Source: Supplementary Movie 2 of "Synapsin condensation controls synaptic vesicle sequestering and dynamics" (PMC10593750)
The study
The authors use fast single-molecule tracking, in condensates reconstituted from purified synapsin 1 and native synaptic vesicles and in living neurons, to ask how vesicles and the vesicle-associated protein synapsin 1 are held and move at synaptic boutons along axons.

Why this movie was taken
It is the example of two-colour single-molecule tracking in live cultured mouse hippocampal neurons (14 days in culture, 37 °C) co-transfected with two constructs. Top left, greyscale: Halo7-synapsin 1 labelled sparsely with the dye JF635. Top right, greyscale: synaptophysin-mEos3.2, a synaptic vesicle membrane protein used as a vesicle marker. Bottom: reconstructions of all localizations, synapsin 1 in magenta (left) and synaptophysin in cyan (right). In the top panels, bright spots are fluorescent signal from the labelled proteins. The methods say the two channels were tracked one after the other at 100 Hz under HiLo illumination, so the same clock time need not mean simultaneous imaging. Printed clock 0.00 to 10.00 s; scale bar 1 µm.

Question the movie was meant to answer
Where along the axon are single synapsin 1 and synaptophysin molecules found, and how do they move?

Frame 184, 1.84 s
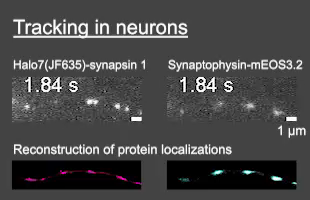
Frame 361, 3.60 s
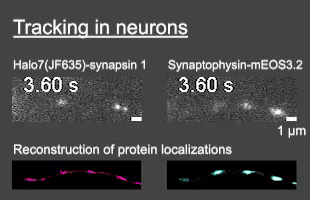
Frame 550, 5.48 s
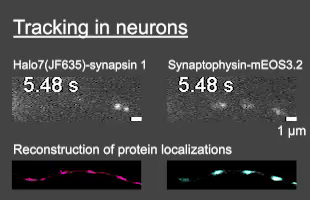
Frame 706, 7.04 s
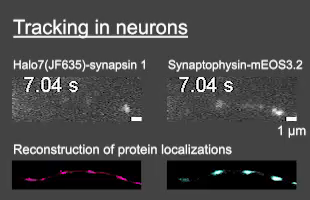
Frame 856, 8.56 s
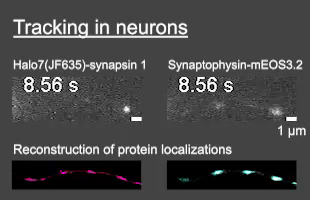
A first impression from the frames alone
Synapsin at the end bouton keeps returning to the same inner position for the whole recording, beside an outer position that is almost always occupied. Seen: with the outer spot fixed, the inner spot is at nearly the same place (within about 0.1-0.2 µm) at 1.42, 2.28-4.00, 5.12-5.48, 7.70, 8.00, 8.84 and 10.00 s, separated by roaming or merged periods (4.28, 5.70, 7.12, 8.56, 9.40 s). When only one spot is visible it sits at the outer position and is often brighter. The notes describe one return near 5.04 s; the sheets suggest a recurring site. Compared by axial position, the two sites lie on either side of the centre of the synaptophysin cluster. Inference: synapsin may hop between a few discrete anchoring sites (vesicle subgroups, actin or another scaffold at the cluster flanks) rather than moving through a uniform condensate. A two-lobed bouton, or replacement by new molecules, could give the same pattern.

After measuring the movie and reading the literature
Synapsin pauses repeatedly, but rarely at one spot
In one axon swelling a synapsin spot alternated between standing still and roaming beside a nearly fixed spot, but after its longest stop only one of four later stops fell on the same place, which is no more than chance would give.

The claim that synapsin keeps returning to one inner place did not pass its main test. After the longest stop, only 1 of 4 later stops lies near it, and places drawn at random from roaming do as well 31-44% of the time. What survives is narrower: in one bouton, labelled synapsin 1 alternates between standing still and roaming.

One spot at the outer end is present from frame 91 to the end with steady brightness, wandering only about 0.1 µm over seconds. A second, about 0.8-0.9 µm inward, stops five times. The longest stop, frames 187 to about 411, lasts about 2.2 s with 30 nm scatter. Its squared displacement is flat over 20-200 ms, while roaming covers a median 0.06 µm² in 20 ms. A two-state model of step lengths, 0.04 against 0.28 µm, fits far better than one state, although crossings of three or four emitters inflate the fast steps. Confined walks at 0.2-1.5 µm²/s gave apparent stops of at most 0.34 s. So 2 of 5 stops (2.2 and 0.58 s) clearly imply holding; the 0.36 s stop is borderline and the two shortest are not distinguishable from a walk. A slower walk could mimic stops up to 0.9 s. At about frame 411 the held spot shifts and smears into a streak without a blank frame, which looks like release.

Stops at frames 143-159, 187-411 and 503-561 coincide within 0.03 µm, but the first two are nearly continuous, leaving one independent return. Later stops are 0.17 and 0.3 µm away. The site is busier than 99% of the bouton after frame 413, but ordinary once that one return is left out. A further emitter is present when it begins, so a new molecule may be responsible. Brightness also differs between stops.

The two positions lie on either side of the synaptophysin centre after correcting a 5-pixel channel offset, but the channels were sequential. Glass adhesion of the outer spot is not excluded: the in vitro movie has stationary spots inside and outside the condensate. Cause and molecular identity are untested.

The paper plots near-immobile tracks in Fig. 3 and Supplementary Fig. 8 but averages each track; I found no description of switching or site re-use. The nearest opened paper shows synapsin 2a immobilization and nanoclustering in boutons. This is a single-bouton example of a known kind of behaviour.

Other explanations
1. Fixed anchoring sites revisited by hopping. For: A, B, C coincide within 0.03 µm; B site occupancy after frame 413 is in the top 0.9% of grid points. Against: 1 of 4 later stops returns, p = 0.31; without C the occupancy is ordinary (12%). About 10%.
2. Replacement by new molecules. For: flux rises about frame 500-505 as C begins with a mobile spot still present. Against: release at about frame 411 looks continuous. About 50% for C; compatible with the main explanation.
3. Two-lobed bouton. For: long residence at ends of an elongated outline is possible. Against: synaptophysin mean image is a single ellipse and the synapsin reconstruction one streak; B is localization-limited. About 5% as full cause.
4. Dye or protein stuck to glass. For: outer spot barely moves for 9 s; stuck spots in Movie 1. Against: it wanders 0.1 µm and lies in the bouton. 15-20% for the outer spot; unlikely for the released inner spot.
5. Uniform confined diffusion at the roaming rate: rejected for B and C only.
6. Drift, repeated frames or compression: no repeated frames (lowest difference 8.3, median 10.2), uncorrelated motions. Rejected.

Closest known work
Nearest opened: PMC10933366, synapsin 2a-mEos3.1 single-particle tracking in hippocampal boutons: immobilization that depends on tetramerization, and presynaptic nanoclustering. Same: synapsin held locally in boutons. Differs: isoform 2a in triple-knockout neurons, population MSD; in what I read no molecule is followed through stop, release and return. Left as new: only a single-bouton, time-resolved example of stop, release and stop for synapsin 1.
PMC10593750 (source, opened): confinement and low-D tail.
Not opened, search listing only: PMC8002314 (review, floats or anchors), PMC7429486 (mobility of 45 synaptic proteins), PMC12436662 (condensates and actin).
PMC5080683 (could not be opened; title only): heterogeneous motion states of synaptic vesicles.

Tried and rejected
Stop segmentation with a tight radius missed short stops and the end of B; checked by kymograph, a second localizer and the HMM. HMM caught C only partly (frames 527-537) and returned four loose stops (frames 91-113, 117-135, 409-421, 909-925). My earlier chance estimate for a return (9-20%) is replaced by the permutation test (31-44%). Left-bouton spot as drift reference: it moves itself, inconclusive. Synaptophysin stops: emitters too dense. Flank claim: after the (1,5) px channel shift the synaptophysin centre is near x 121.6, between the spots at 117.2 and 125.5, but channels are sequential and the reconstruction shows no two foci. Tests the claim still needs and that could not be run: identity of molecules, 50 s data, fiducial, fixed-cell control.

